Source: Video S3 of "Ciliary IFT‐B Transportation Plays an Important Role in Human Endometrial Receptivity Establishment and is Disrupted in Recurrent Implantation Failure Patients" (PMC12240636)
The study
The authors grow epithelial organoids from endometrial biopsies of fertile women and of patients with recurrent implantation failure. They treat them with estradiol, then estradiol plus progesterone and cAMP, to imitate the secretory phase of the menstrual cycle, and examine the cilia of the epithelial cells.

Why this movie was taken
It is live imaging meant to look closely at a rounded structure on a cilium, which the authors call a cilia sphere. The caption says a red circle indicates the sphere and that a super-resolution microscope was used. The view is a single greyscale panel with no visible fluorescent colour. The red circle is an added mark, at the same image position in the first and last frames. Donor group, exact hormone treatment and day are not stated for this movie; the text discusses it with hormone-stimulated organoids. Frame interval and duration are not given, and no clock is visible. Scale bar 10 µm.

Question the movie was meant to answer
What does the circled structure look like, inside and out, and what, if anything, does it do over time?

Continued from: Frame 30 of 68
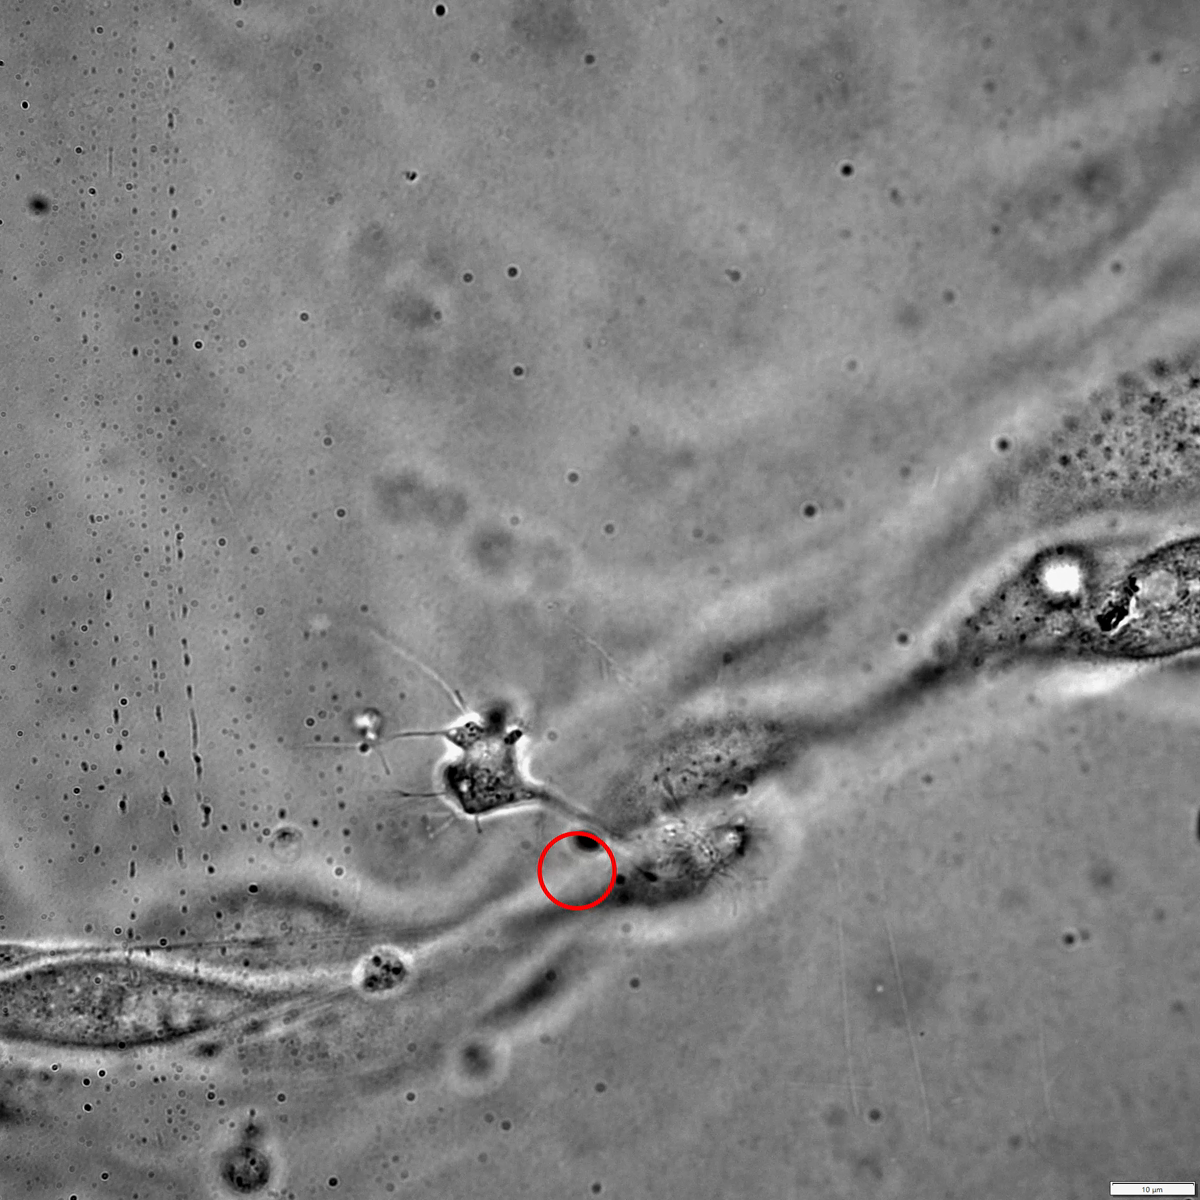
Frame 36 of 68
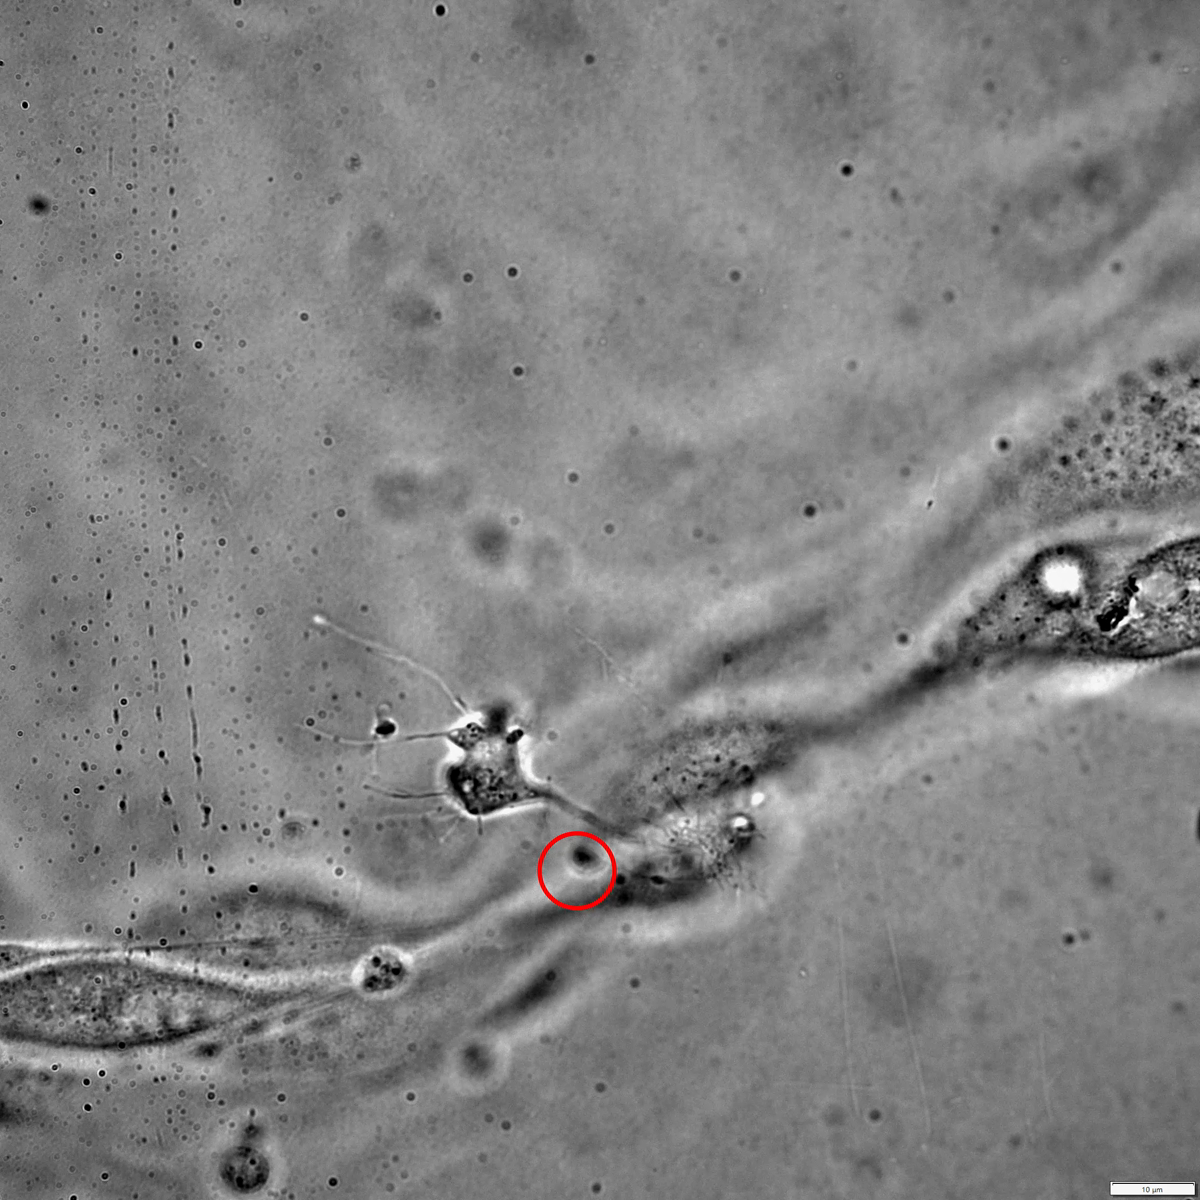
The circled body leaves its parked position and swings about 2 µm back from the small cell's process, mostly after frame 33, so whatever held it there was reversible. This weakens firm adhesion and favours loose contact or a tether at rest. As it moves, it turns from a flattened oval into a rounder profile with a dark core and a broad, blurred margin. The blur means that it lies out of the focal plane, so a height change, perhaps with rotation, explains the new look better than filling or release, and its true size cannot be read here. Its stalk is unresolved, but the dark swelling on the tether stays about 9 µm from it, so the pair still moves as one linked structure.

The small cell's longest extension comes into focus along its full length, confirming that it had not retracted. The cluster on the next extension changes from bright lobes to a thin ring, a dark lobe and a small bead at frame 35, then looks like one dark oval under a faint ring at frame 36. Its parts invert in contrast one by one without dispersing, which fits several joined compartments at different heights. The neighbour's projections reorient, and a bright body appears beside them, perhaps one of its dark bodies at a new height.

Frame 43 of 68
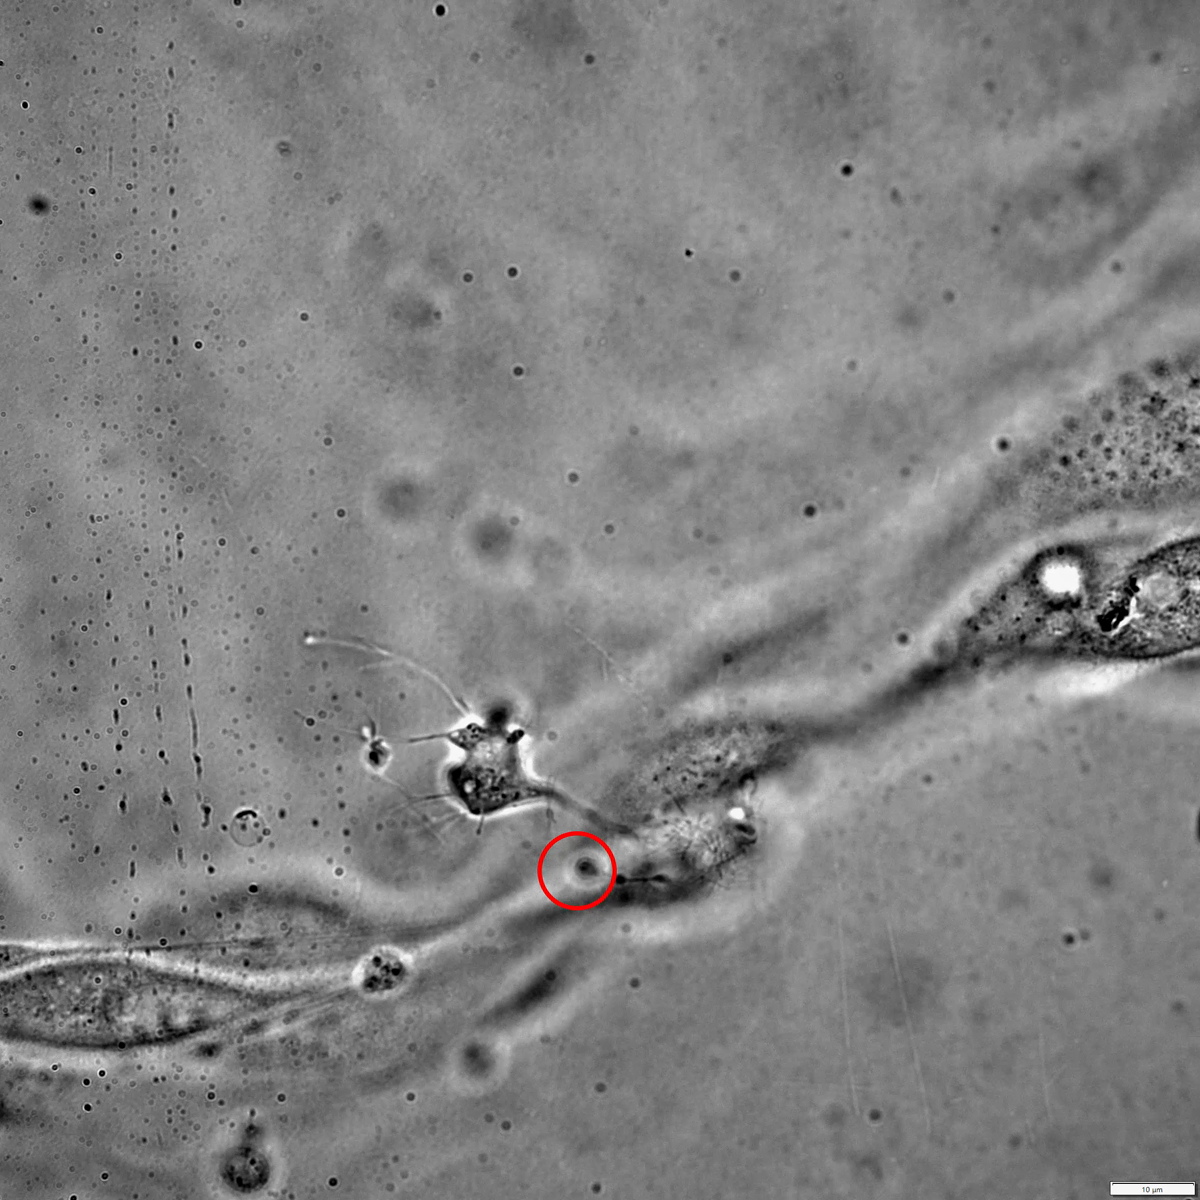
The circled body swings a further 1.3 µm or so from the small cell's process, continuing its return, so its earlier stay there was temporary. It passes through an oval profile at frame 41 and ends as a small, rounded, paler core around one dark granule, inside a wide blurred halo. That halo marks a body still away from the focal plane, so this view fits turning or a height change, without visible release.

Its tether dips as the body comes down: by frames 41 to 43 a dark thread runs from the swelling toward the body, passing over a dark spot in the neighbouring cell. The spot itself never moves while the swelling and thread do, so it probably belongs to the cell and only overlaps the tether. The body and the swelling keep about 9 µm apart, so the link is intact, though its ciliary identity is still unproven.

The small cell's cluster opens into distinct lobes by frame 37 and swings below its shaft, as expected for several joined compartments. The longest extension bends smoothly and side branches come into view. A thin-walled, vesicle-like body about 4 µm wide, drifting since the first frames, moves about 5 µm farther from this cell and is probably untethered; the circled body does not follow, consistent with a tether, although flow may differ locally.

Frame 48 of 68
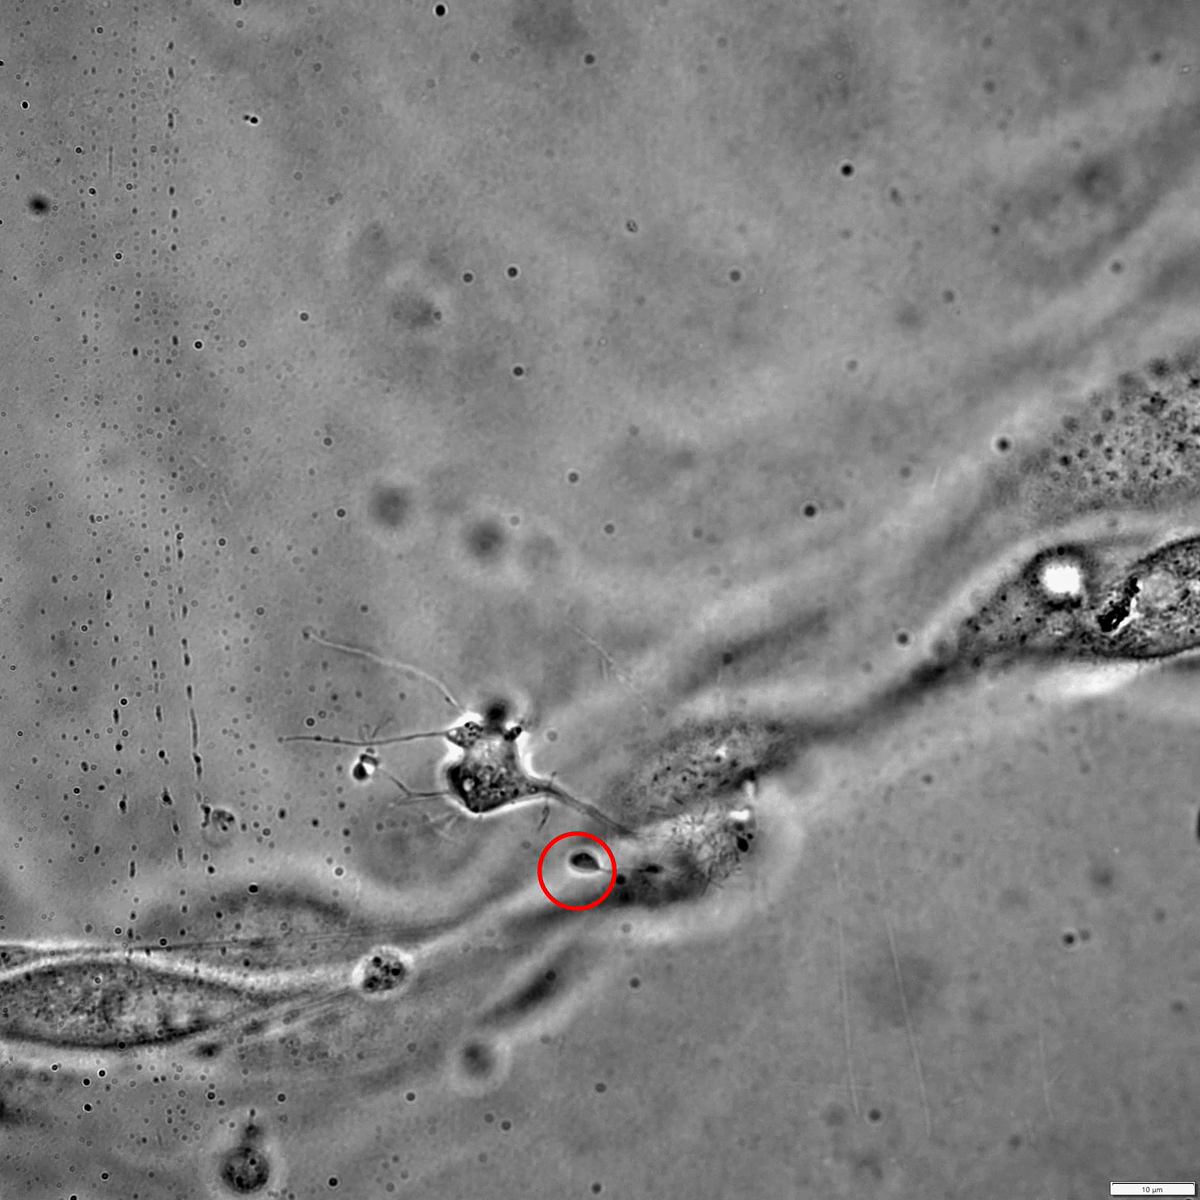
The circled body's tether comes back into view, so its earlier disappearance was most simply tilt out of focus, not detachment. Staying within about 1 µm of its frame-43 position, the body turns from the pale, rounded view to a dark, sharper oval by frames 46 to 48. Its end facing the neighbouring cell then tapers into a fine stalk that runs straight to the dark swelling, much as in the first frames, and the thread has lifted clear of the fixed spot it crossed before. The granule shows as a bright point at frame 46 where it was dark at frame 43, so contrast here depends on height as well as on contents. Recovery of the stalked form after several pale phases strengthens the case for a lasting compartment that rotates, without net growth or release. Whether the stalk contains an axoneme remains unknown.

The small cell's second extension comes into focus well beyond the cluster, showing fine side branches, while a thread links the cluster to the forked process below. The cluster may therefore hang from that lower process, not from the extension I assigned it to. The loose vesicle-like body drifts roughly 3.5 µm farther away, again unlike the stalked one.

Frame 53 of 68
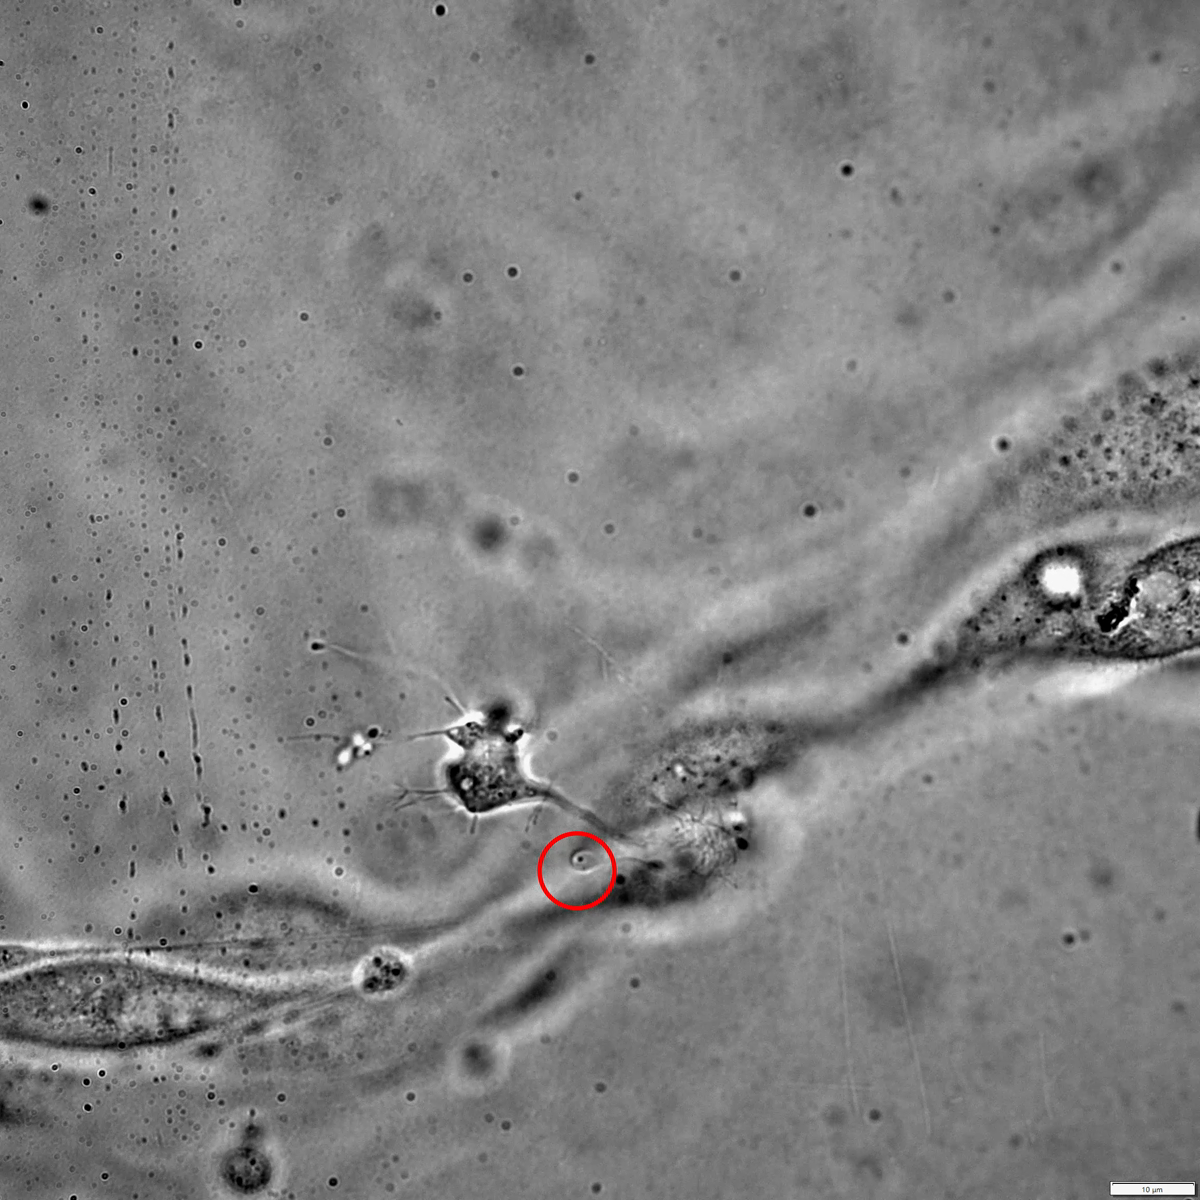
The circled body stays anchored while turning abruptly from its dark form to a pale one. Through frame 51 it is a dark oval whose tapered end continues into a stalk toward the neighbouring cell. At frame 52 two granules show in a greyer interior, with the stalk still joined, and by frame 53 the outline is faint, brightest as a ring about 2 µm wide around one granule at the blunt end, with a pale tapering remainder on the stalk side. It has moved barely 0.5 µm, and the thread still runs from its tapered side to the dark swelling, so this optical change needs no detachment. Because the teardrop and its stalk are still traceable, the body has probably passed through the height at which its phase contrast cancels, rather than turned end-on. Loss of contents could also lower contrast, but nothing is seen leaving and earlier recoveries make that less likely.

The small cell's longest extension regains a dark tip bead as its middle fades, and its cluster swings up to the second extension as bright lobes, while cell bodies hold steady. Individual tilting therefore fits better than a whole-field focus shift.

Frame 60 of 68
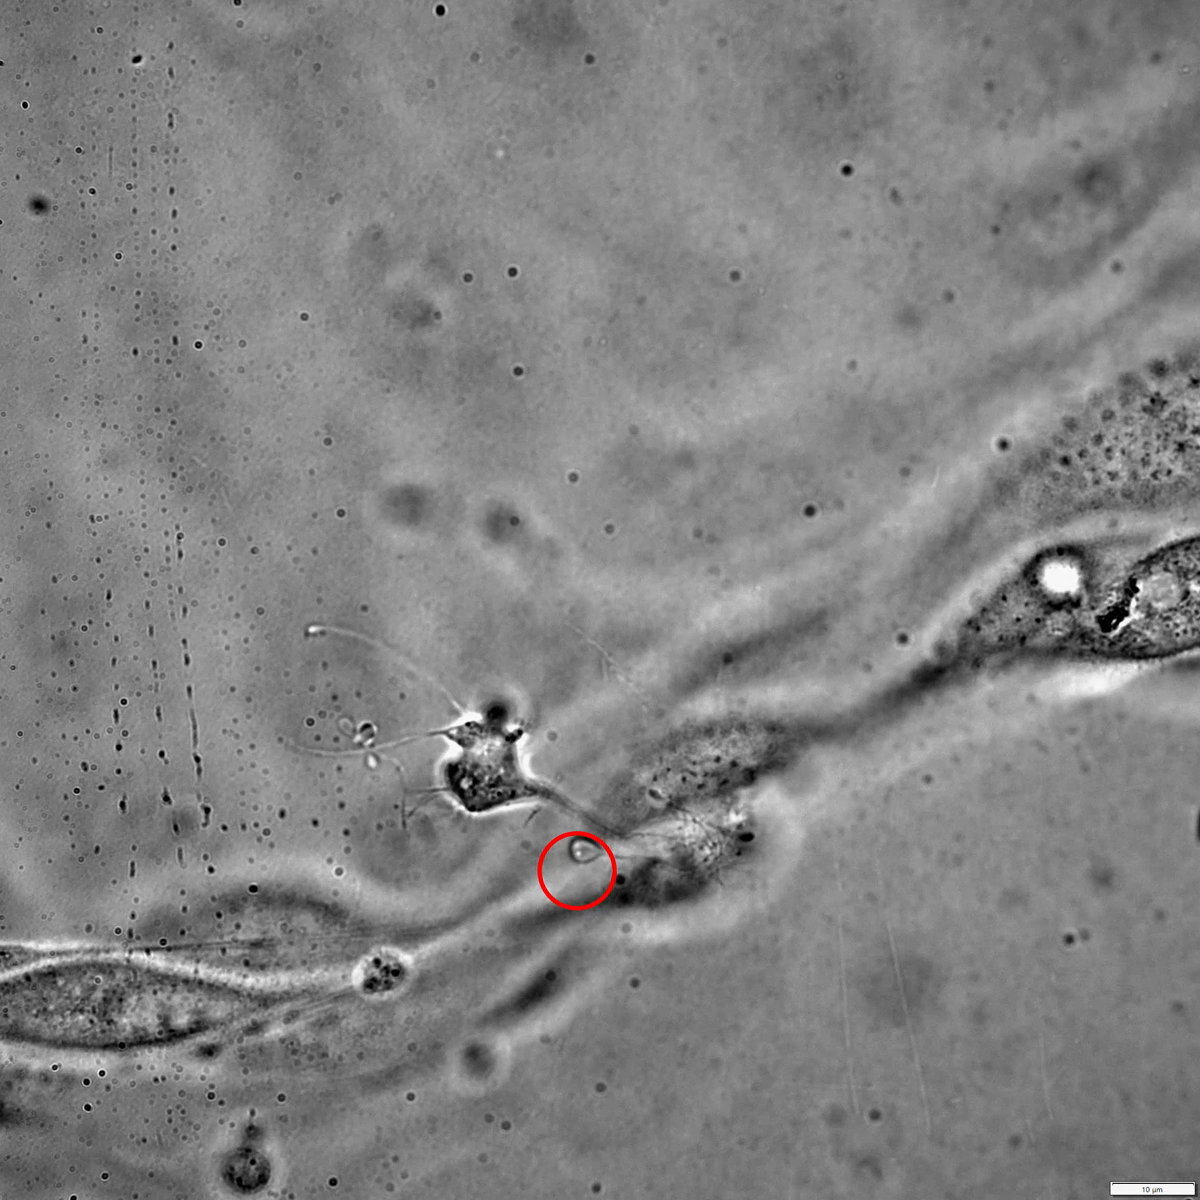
The circled body stays tethered but now shows a new optical face, so its contrast reflects height and orientation as well as contents. At frame 54 it is a full, low-contrast teardrop around one dark granule; it turns into a bright spot with a faint outline at frame 55, then into a dark-rimmed body with a bright centre by frames 57 and 58. The granule itself is dark at frame 54 and bright at frames 59 and 60, the inversion expected of a small phase object crossing focus. By frame 60 the body is a bright teardrop tapering into its stalk, which reaches the dark swelling, and it lies about 1 µm nearer the small cell's process. Its outline is again at least 3 µm long, which argues that the faint phase was not lasting collapse or loss of contents. My early inference of dense contents from a dark interior is therefore weak: the lumen could be fairly dilute with one or two granules.

The small cell's longest extension likewise turns its tip bead from dark to bright. Its cluster changes from bright lobes to thin-walled loops, supporting several joined membrane compartments, while a curved thread beside it again runs toward the lower process.

